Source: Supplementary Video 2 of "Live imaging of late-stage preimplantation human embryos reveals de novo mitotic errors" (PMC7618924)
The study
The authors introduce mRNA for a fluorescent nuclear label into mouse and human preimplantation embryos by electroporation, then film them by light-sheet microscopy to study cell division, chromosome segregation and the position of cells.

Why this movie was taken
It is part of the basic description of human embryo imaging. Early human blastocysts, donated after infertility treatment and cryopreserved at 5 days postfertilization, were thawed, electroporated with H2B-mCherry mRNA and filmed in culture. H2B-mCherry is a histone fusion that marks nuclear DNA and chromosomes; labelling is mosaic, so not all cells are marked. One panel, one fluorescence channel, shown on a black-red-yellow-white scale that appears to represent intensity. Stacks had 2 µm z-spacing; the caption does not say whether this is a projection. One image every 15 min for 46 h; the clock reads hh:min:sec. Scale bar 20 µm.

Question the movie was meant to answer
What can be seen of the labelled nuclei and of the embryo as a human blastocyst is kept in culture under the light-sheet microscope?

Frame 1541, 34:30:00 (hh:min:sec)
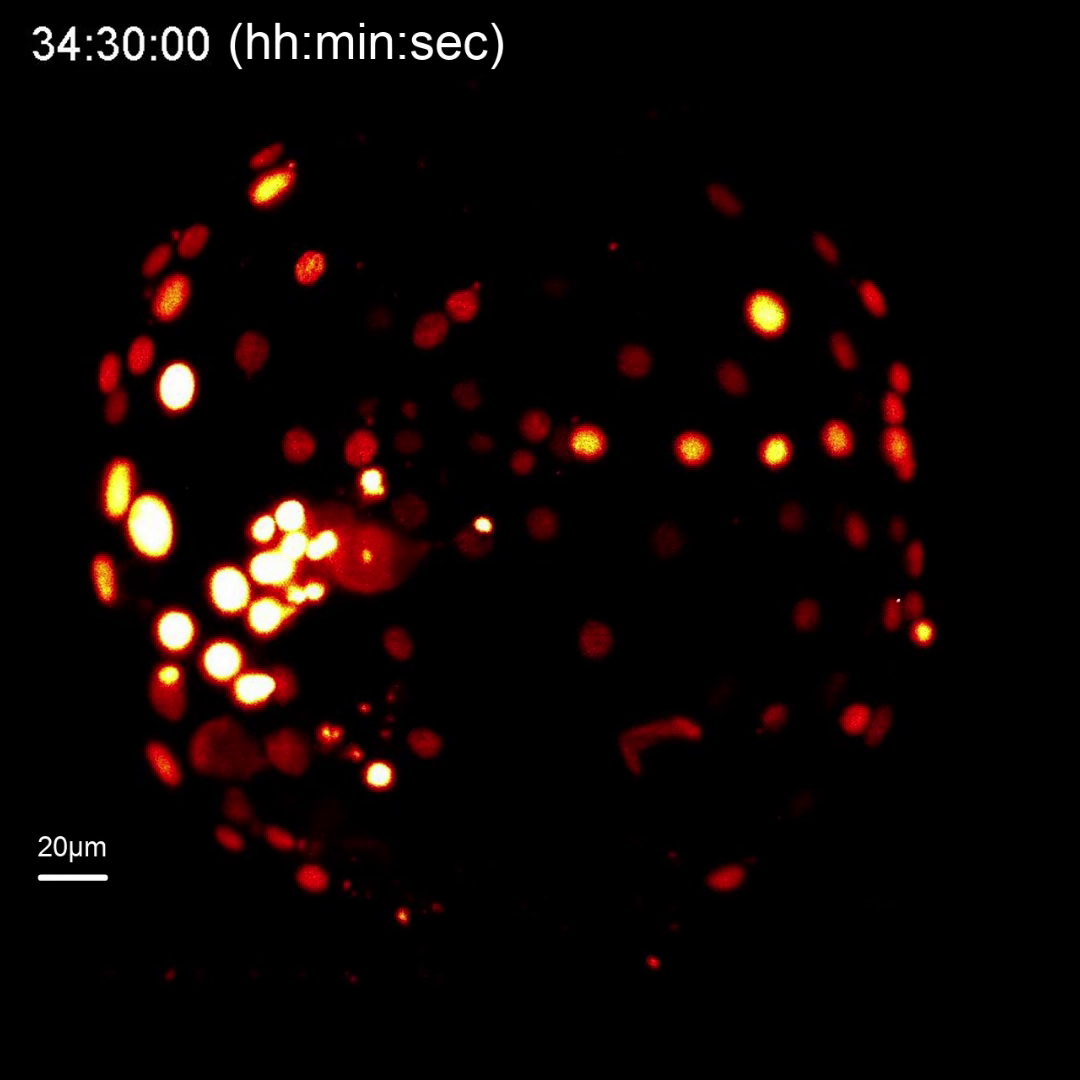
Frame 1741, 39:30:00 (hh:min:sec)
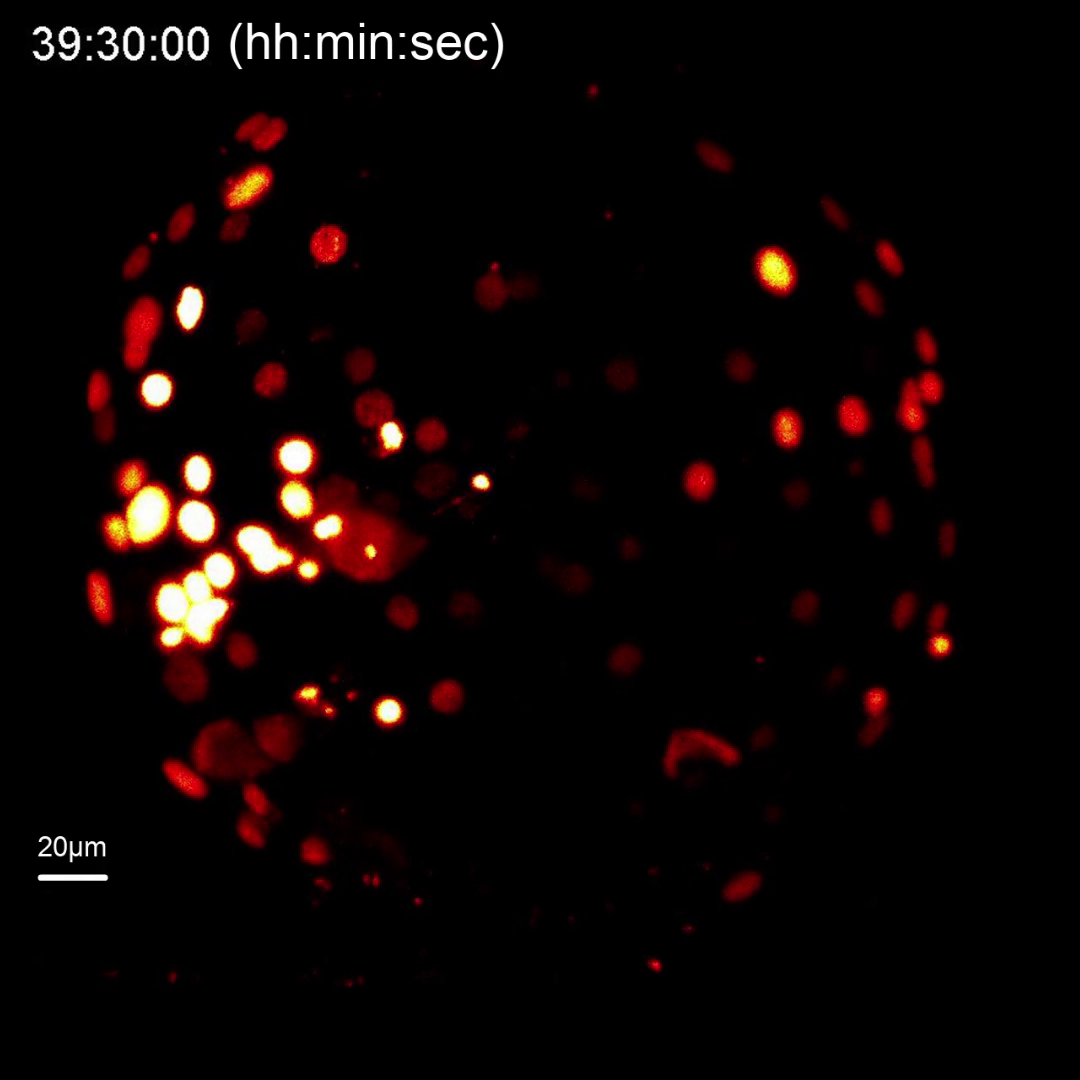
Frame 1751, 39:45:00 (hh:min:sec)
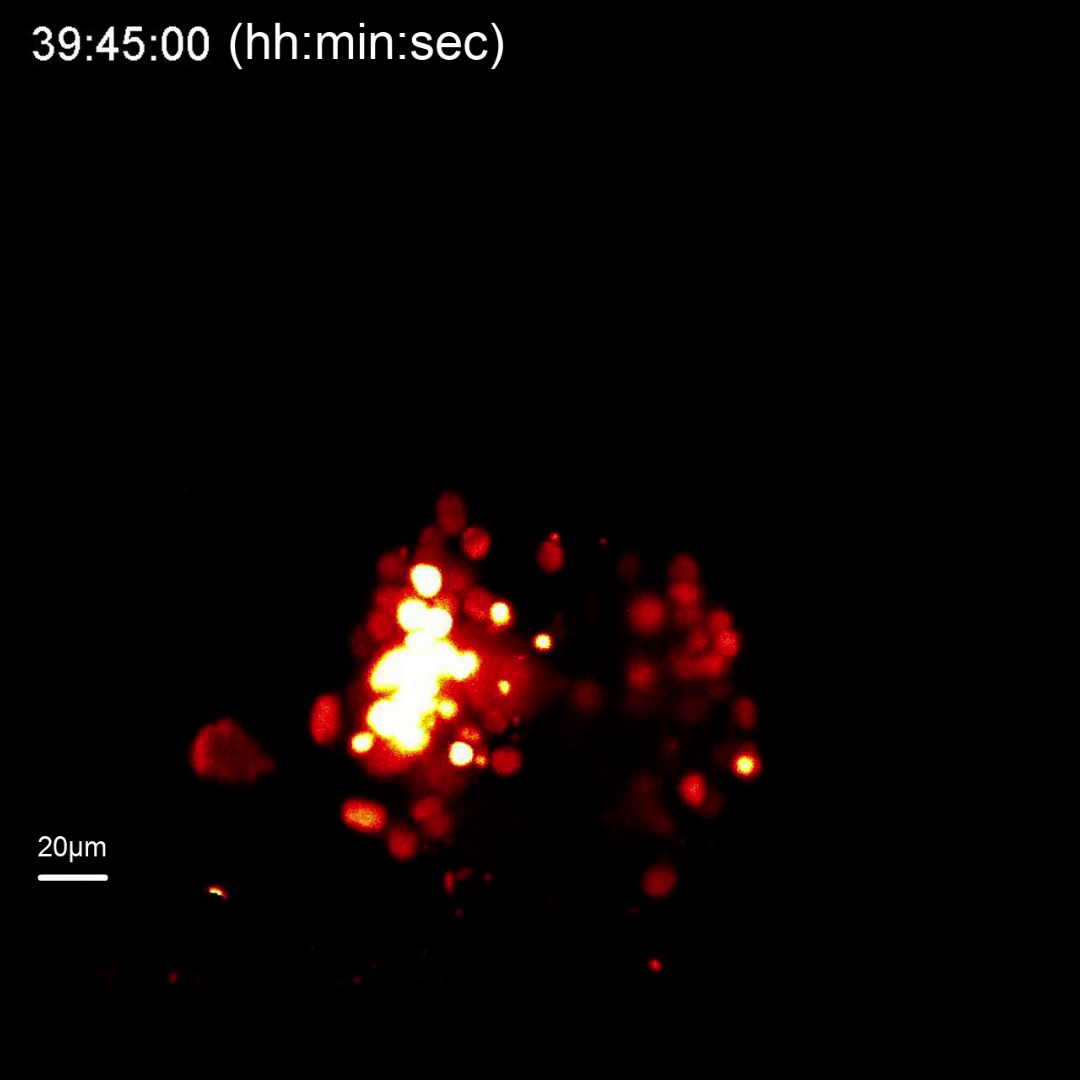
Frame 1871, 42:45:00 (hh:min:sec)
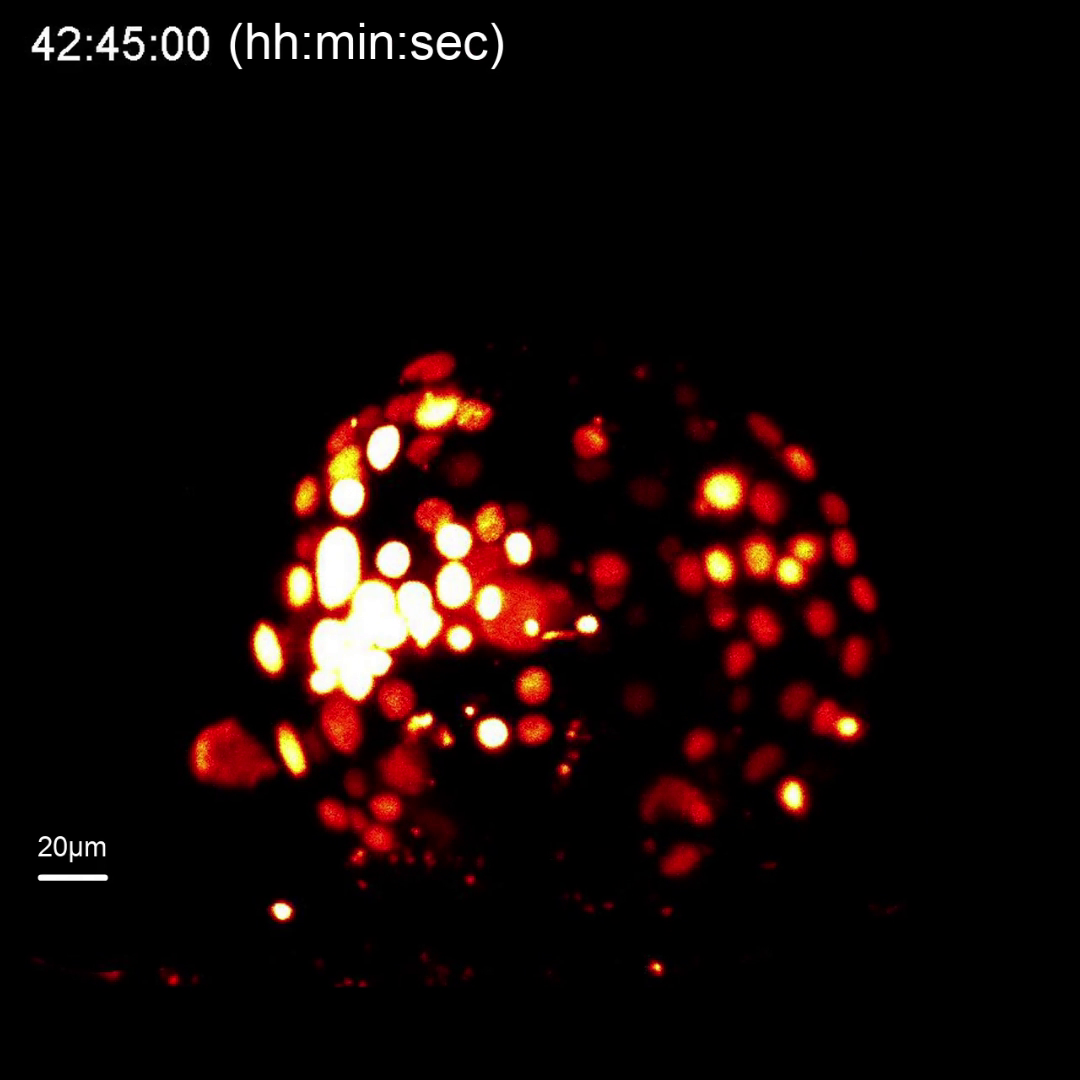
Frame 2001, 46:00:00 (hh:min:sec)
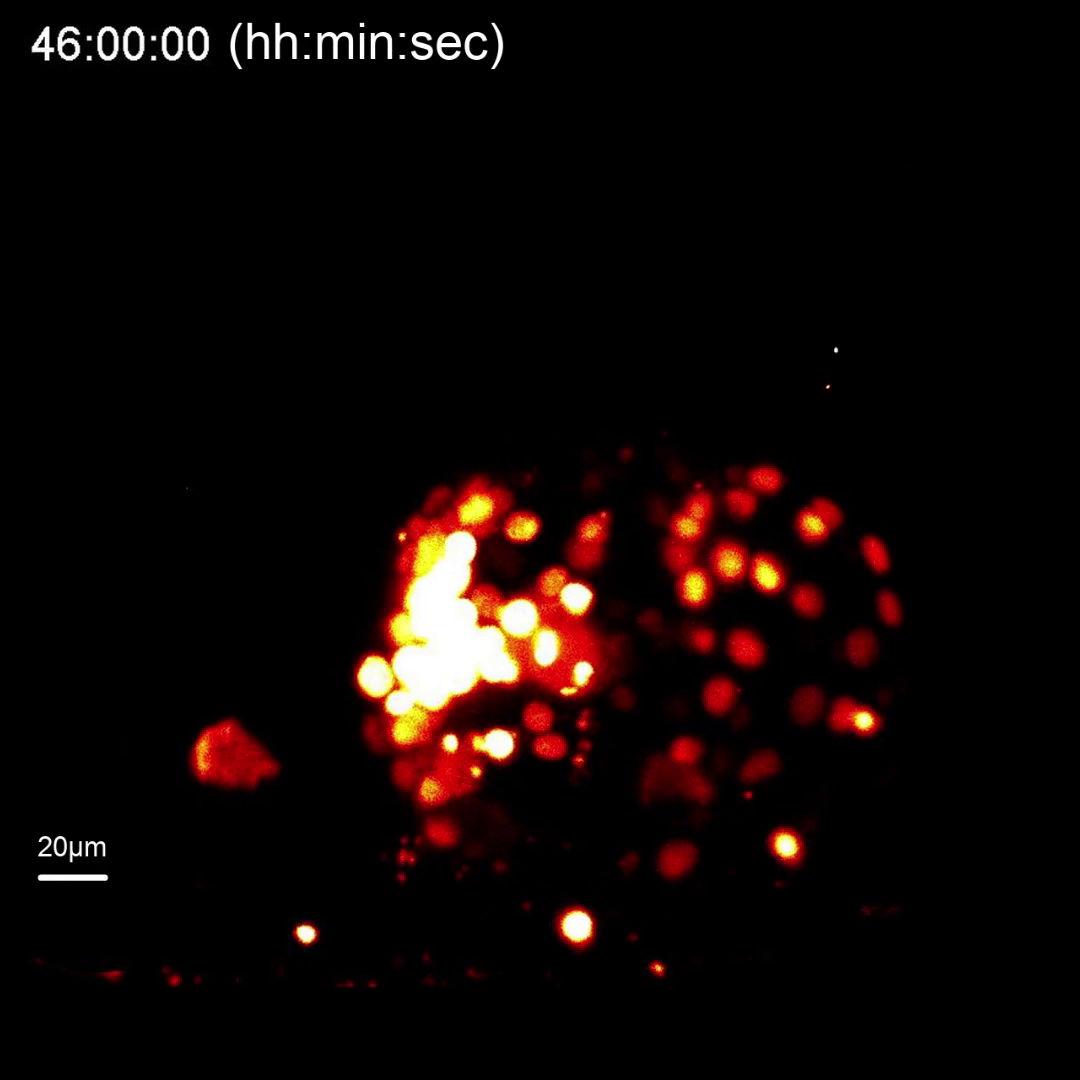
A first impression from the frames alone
A tether containing H2B lengthens as the cavity expands and is found again, shorter and brighter, after the deepest collapse. From 30:15 a thin beaded strand joins the tapered diffuse body to a compact bright body. The gap between tip and body grows as the blastocyst inflates, from roughly 13 µm at 30:15 to 20-25 µm by 38:00-39:15. After the 39:45 collapse a short, bright strand joins what look like the same two partners by 42:00. The body is drawn into a cone that points along the strand, which suggests tension. A continuous elastic cell process that stretches with the cavity and thickens on recoil would explain the changes in length, brightness and body shape together. It would also be a physical link across a pumping cavity that survives a volume loss of about 85-90%. Cytoplasmic strings are known in human blastocysts, but a string attached to a large diffuse body and carrying reporter histone is not explained by the background. Trailing chromatin from a failed division, or debris on a thread, remains possible. Part of the brightening is an imaging change at 40:00.

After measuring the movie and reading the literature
A fluorescent tail on a small bright body
In one human blastocyst a small bright body carries a thin fluorescent tail for about ten hours, but whether the tail is tied to the larger faint body beside it, or acts as an elastic tether, is not shown.

Three tests that the tether claim needs cannot be run here: depth of strand and bodies, a membrane or DNA label, and sight of the strand throughout collapse. Attachment and elasticity are therefore untested directly, and indirect tests give mixed results.

What is seen is one strand in one embryo. A thin, uneven line leaves a compact bright body toward a larger diffuse body in 34 of 41 time points from 29:30 to 39:30. It is 1.3-1.9 µm wide and well above background. It appears as the body moves away from a bright nucleus, while the embryo's width is flat, so its first growth reflects separation rather than inflation.

The reader's gap is right: 12.4 µm at 30:15 and 21.8-24.4 µm at 38:45-39:30. The visible strand grows less, from about 9-13 to 15-16.5 µm, and in those last 4 of 4 frames goes dark 5-8 µm before the tip. A second method shows almost no growth after 30:30 but cuts off the dim end.

Alignment cuts both ways. In 11 of 12 time points up to 32:15 the strand's axis misses the tip by at least 3 µm. From 32:45 it passes within 3 µm in 19 of 26, and sometimes reaches the cone, as at 38:15. Later contact is therefore possible, as is overlap in projection. The cone was present before the strand, so its shape is no proof of tension.

After the 39:45 collapse the detector finds nothing in 5 of 9 frames and fragments in 4. A bright strand then appears in 5 of 5 at 42:00-43:00. It is somewhat shorter, 12.0-13.7 µm, but shows no trend as the embryo re-expands and no clear thickening. Its peak falls six-fold from 42:15 to 43:00, so brightness does not follow length. That it is the same strand is inferred.

No other movie can test this: one is the same embryo earlier, the rest are too small or unsuitable. The paper's searched text does not mention a strand; no figures were available. The nearest opened paper describes cytoplasmic strings with moving bodies in human blastocysts. What remains new is one strand visible with a histone reporter.

I favour a labelled tail on a fragment or remnant (0.45), then a cytoplasmic string anchored elsewhere (0.3); an elastic tether to the cone is less likely (0.15). Cause and identity are untested.

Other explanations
1. Cytoplasmic string or retraction fibre anchored on a cell near or behind the diffuse body. For: strings are common in human blastocysts and carry vesicle-like bodies; long-lived alignment after 32:45; modest lengthening. Against: published strings join inner cell mass to mural trophectoderm, and no mural anchor is visible; H2B does not label membrane. 0.3.
2. Elastic tether from cone tip to compact body surviving collapse (first reader). For: 19 of 26 alignment after 32:45, strand reaching the cone at 38:15, likely the same partners afterwards, shorter strand. Against: 11 of 12 early misses; cone first; no clear thickening; no trend in length at 42:00-43:00 while the embryo grew 215 to 236 µm wide; six-fold brightness loss at 42:15-43:00; not traced through 39:45-41:45. 0.15.
3. Chromatin trailing from a failed division. For: histone label. Against: the body is already compact at 28:45; its origin was not traced. 0.07.
4. Display or projection artefact. Against: the strand moves with the body for 10 h. 0.03 for the strand; focus, orientation or display change likely contributes to the late brightness.

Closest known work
Nearest opened: PMC10366360 (passages), cytoplasmic strings in human blastocysts, variable thickness, vesicle-like bodies moving both ways. Same: thin strand with a body in the cavity. Differs: time-lapse morphology without histone label, both ends anchored.
PMC9366165 (opened, passages): strings in 1,002 of 1,267 cycles; reviews mouse filopodia, short ones ending in the cavity and long ones crossing it. Differs: no reporter histone, no strand followed through collapse; it cites a study linking strings with collapse (not opened).
Abstracts only: PMC4490561 (beaded strings of apoptotic monocytes, nuclear content excluded); PMC10875028 (micronuclei and fragmentation); PMC8356461 and PMC7539487 (expelled debris).
Left as new: only that one such strand is visible with an H2B reporter; its nature is open.

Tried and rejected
Top-hat length before collapse cut the dim far end (mostly 8-10 µm) and sometimes took nuclei; not used there, though it would show almost no lengthening after 30:30, which goes against the growth claim. First tip finder replaced. Fixed-spot brightness reference had no signal. Peak counting failed after 40:00. One run returned nothing. A bead chain nearby, seen at 26:45-38:00, was compared by eye only.

